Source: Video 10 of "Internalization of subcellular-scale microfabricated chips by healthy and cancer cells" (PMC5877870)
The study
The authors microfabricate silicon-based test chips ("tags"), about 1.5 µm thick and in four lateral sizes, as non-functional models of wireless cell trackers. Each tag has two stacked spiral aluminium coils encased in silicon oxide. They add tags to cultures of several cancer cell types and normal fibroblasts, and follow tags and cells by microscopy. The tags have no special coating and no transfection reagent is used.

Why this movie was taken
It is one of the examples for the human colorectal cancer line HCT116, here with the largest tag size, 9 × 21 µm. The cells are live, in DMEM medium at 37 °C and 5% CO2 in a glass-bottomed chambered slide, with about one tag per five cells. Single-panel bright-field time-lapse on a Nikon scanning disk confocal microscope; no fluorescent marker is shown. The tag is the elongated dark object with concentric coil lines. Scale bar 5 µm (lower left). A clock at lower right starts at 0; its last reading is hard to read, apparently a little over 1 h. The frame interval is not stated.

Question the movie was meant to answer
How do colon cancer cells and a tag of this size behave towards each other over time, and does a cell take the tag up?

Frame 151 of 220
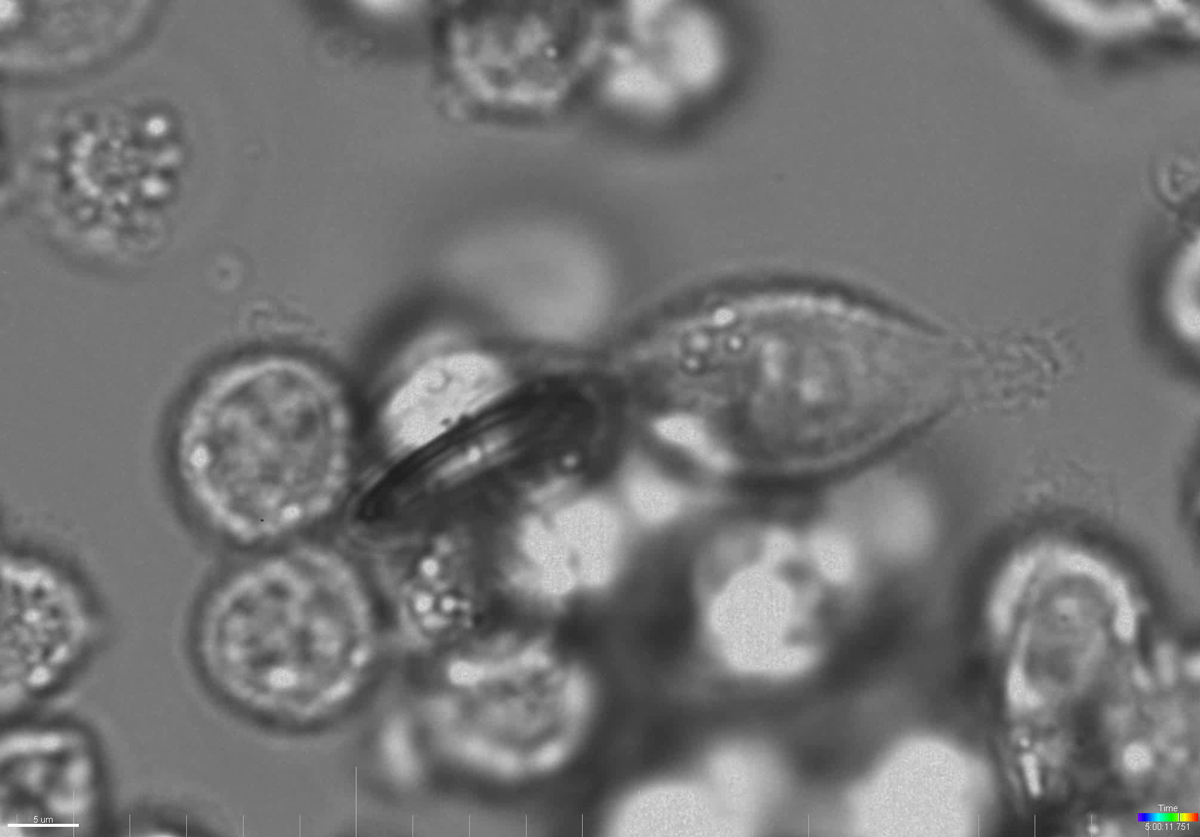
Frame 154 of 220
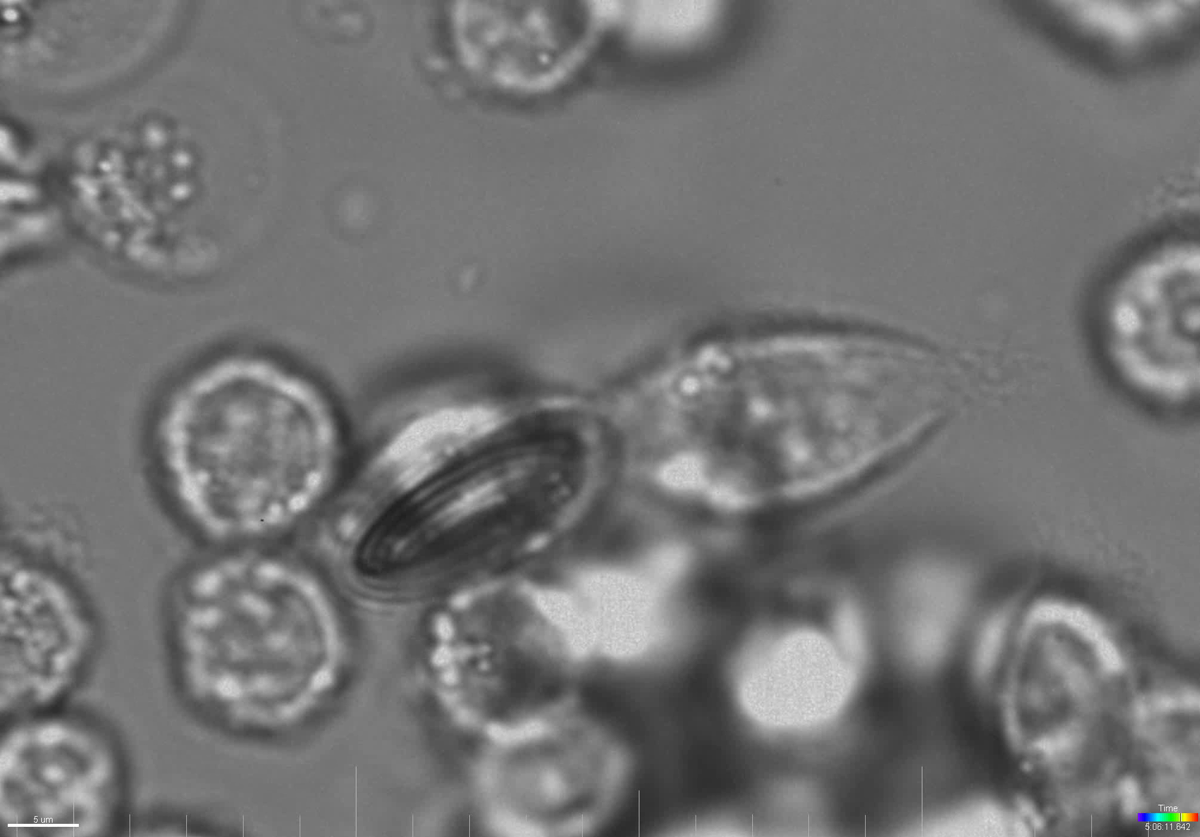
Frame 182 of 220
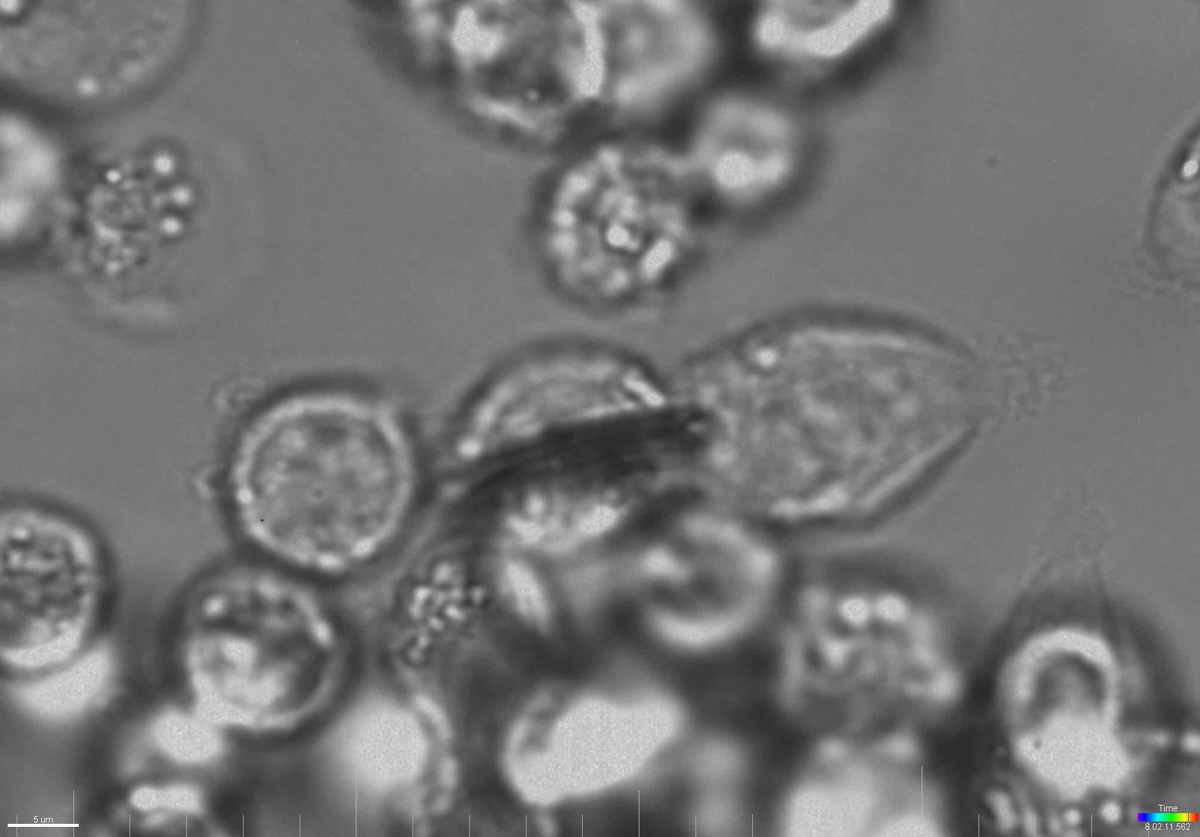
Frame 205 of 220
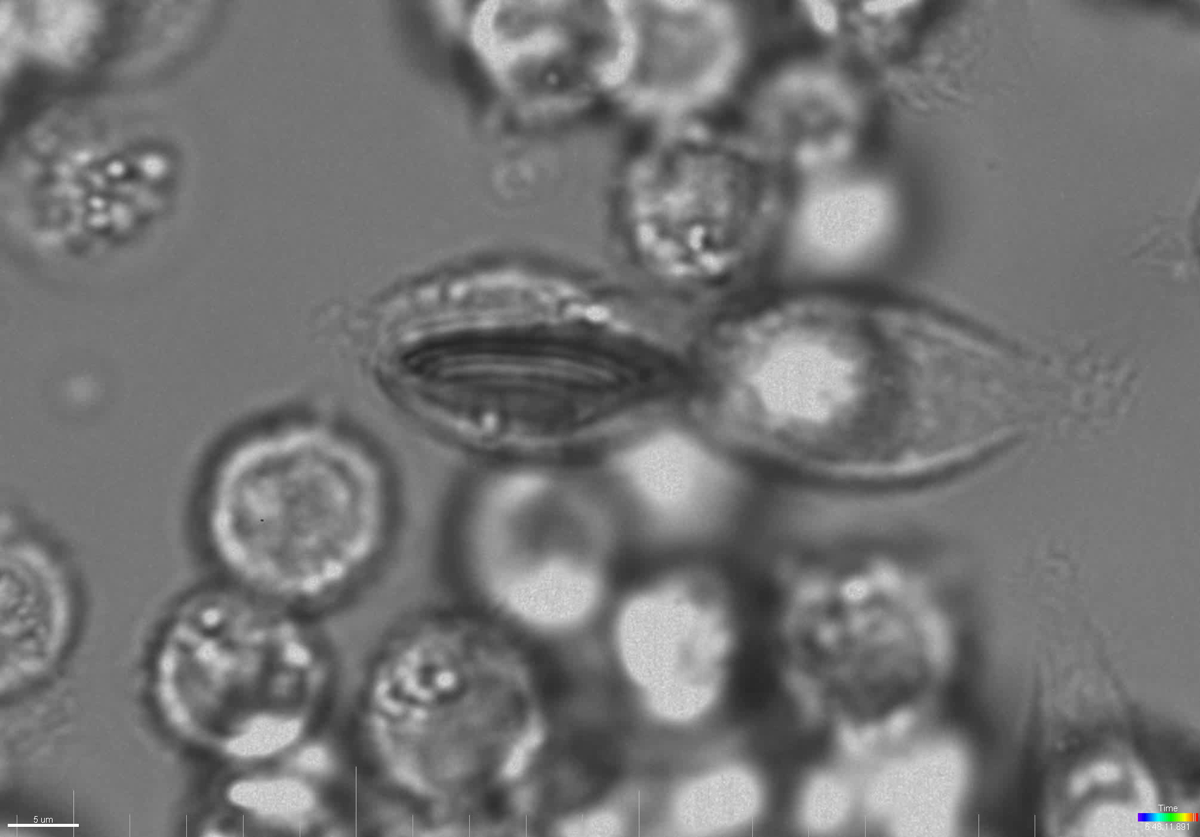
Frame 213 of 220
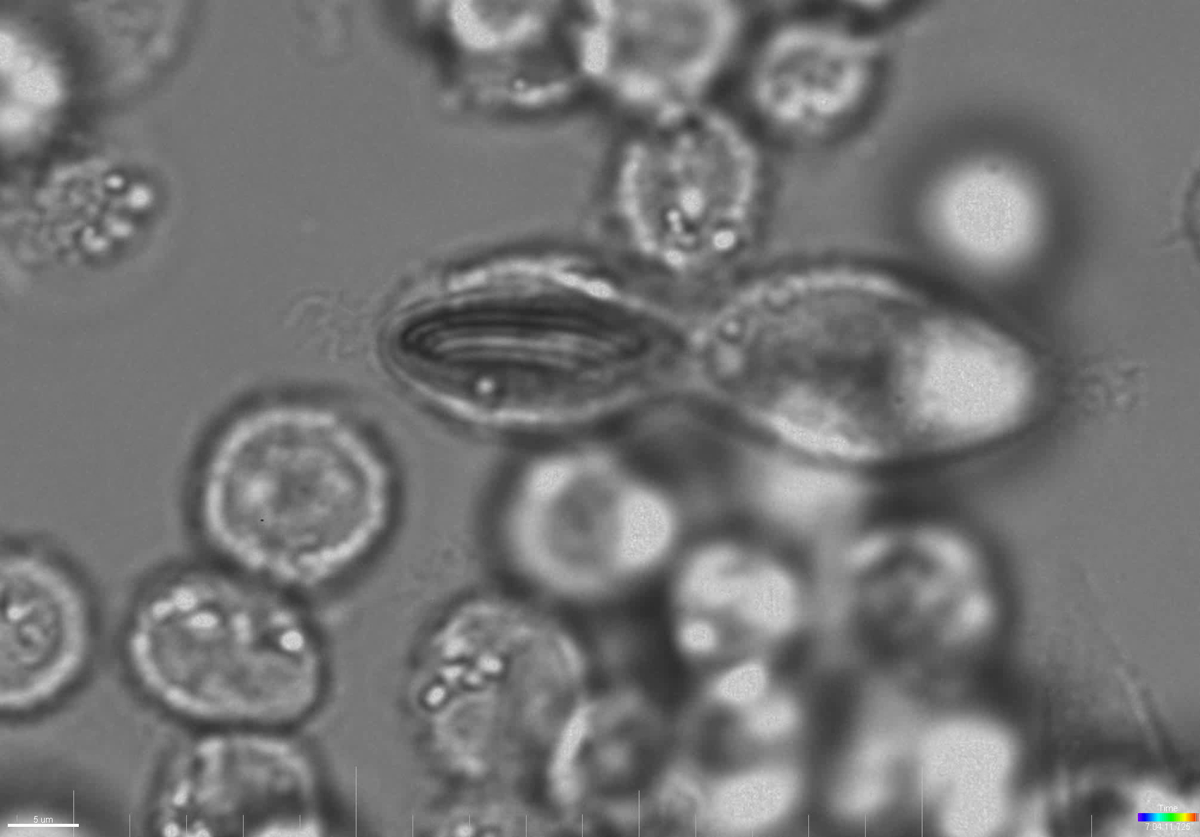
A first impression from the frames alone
The host and its partner end as a collinear doublet with free poles fringed and a pinched waist between them. Seen: the larger cell is a spindle with a fringe at its free tip through most of this span. From about frame 201 the host is also lens-shaped, with a fringe at its own outer tip, and the tag has swung into line with the shared axis. By frame 213 the two meet at a narrow waist. Most nearby cells stay round. Inference: the two may pull in opposite directions against a persistent link, and this tension could orient the tag and draw the host into a matching spindle. The link could be an adherens junction or an unfinished intercellular bridge between sisters. If they are sisters, the tag would be loading a cell that is still connected to another, so its host might not be a single separate cell.

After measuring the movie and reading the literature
Tag-loaded cell and neighbour stretch in opposite directions
In the one pair seen, a colon cancer cell holding a chip and the cell touching it end as two lens-shaped cells in a line with ruffling outer tips; the chip's final swing into line coincides with its own cell spreading, and what turns it, or whether the cells are sisters, was not tested.

What could not be tested comes first: the movie has no labels, force measurement or cut, so tension and sisterhood remain open. The shape described by the first reader is real, in one pair.

The clock ends at 7:18:11, two minutes per frame. Host and partner touch by about frame 74 and may have arrived together as a blurred doublet at 43-48. The partner becomes a spindle with a ruffling free tip, clear from about 143. At 192-196 a fringe appears at the host's own outer side (texture 1.2-2.4 before, 3.2-6.6 after, with a floating cell inflating some values). By 201 the host is lens-shaped and its outer edge has moved about 5 µm. The waist narrows from about 7-8 to 3.5-4 µm at 213-217, then perhaps widens to 5 µm.

Tag angle gives mixed evidence about cause. It is 3-7° from the pair axis at 113-130, 17-24° at 138-170, 9-10° at 176-182, 28° at 194 and 0-4° from 201. The long misaligned stretch shows that a polarised, elongated partner is not sufficient to line up the tag. The final swing coincides with the host's own spreading. But the earlier alignment, at the partner's greatest stretch and without a visible host fringe, shows that host spreading is not necessary either, and leaves room for pulling. I favour host shape for the final swing, at about 60%, from a single event.

Other movies help only in part. The complete arrangement occurs in 0 of 5 opened. In S9, the only other colon movie, the lone cell is a fringed spindle before uptake, so this shape needs no partner; after uptake it is round, so hosts do not always become lenses. In melanoma movies S1 and S2 tags lie sometimes along and sometimes across the cell. A tag-free melanoma doublet after division in S5 also elongates and separates, so shape alone cannot identify sisters or strangers.

For sisters there is persistent contact; against it, no division is visible and the waist stays wider than the 1.5-2 µm reported for an early bridge. A hidden thin bridge is not excluded.

The source prints this doublet with an oblique tag in its colon series and shows tapered pairs at 30 h. Free-edge protrusion in touching cells is known. What is left is one time course of chip angle beside host spreading, of modest interest.

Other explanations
(a) Pull across the contact turns the tag and shapes the host (about 25% as main cause). For: the alignment at 113-130 coincides with the partner stretching (270-425 px, 3-7°); partner length changes as the host shifts while its right edge moves little; final alignment comes with renewed partner lengthening (280 to 340 px). Against: tag 17-24° off at 138-170 although the partner was still long (340-350 px) and fringed. Untested: recoil, traction.

(b) Sisters joined by an unfinished bridge (about 8%; can coexist with either). For: an out-of-focus doublet at 43-48 probably becomes host and partner; contact persists to the end. Against: no division is seen; the visible waist is never narrower than about 3.5 µm, versus a bridge of 1.5-2 µm at first and 0.1-0.3 µm late (PMC9730121). A thin bridge hidden in the contact is not excluded, and tracking through defocus is uncertain.

(c) Projection, tag roll or focus gives the apparent alignment (about 7%). For: the tag tilts and rolls, and blurred cells cross the waist at 203-211. Against: waist, fringes and alignment are visible in frames outside that window.

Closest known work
Nearest: PMC5877870 (source, opened by search, figure seen): pictures the same doublet one stage earlier, without comment in passages read. 
PMC4552721 (opened): N-cadherin neural crest doublets protrude away from contact; E-cadherin reverses this. Same: free-edge protrusion in touching cells. Differs: cell type, no tag. 
PMC9730121 (opened): respreading daughters pull on their bridge with nN forces. Differs: proven sisters, thinner bridge, no cargo. 
PMC5823655, PMC7279308, PMC8446022: abstract openings only. 
Left as new: only the time course of tag angle beside host spreading in one pair.

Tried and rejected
Automatic tag segmentation: unreliable in many frames, so hand marks were used. Texture background box contained a cell; late host values (217-220) overlapped a neighbour; both discarded. No mitosis giving the pair was found in frames 1-72, but the cells come from an out-of-focus layer, so this is not proof of absence. Successive-frame differences at 150-220 are 12.7-21.9, no duplicates. My first report said the tag 'must' follow its host's long axis and gave 75%; alignment without a host fringe at 113-130 and mixed tag angles in S1/S2 do not support that strength, so both are reduced. Partner length against waist position was not used as a correlation, since both share the waist mark.

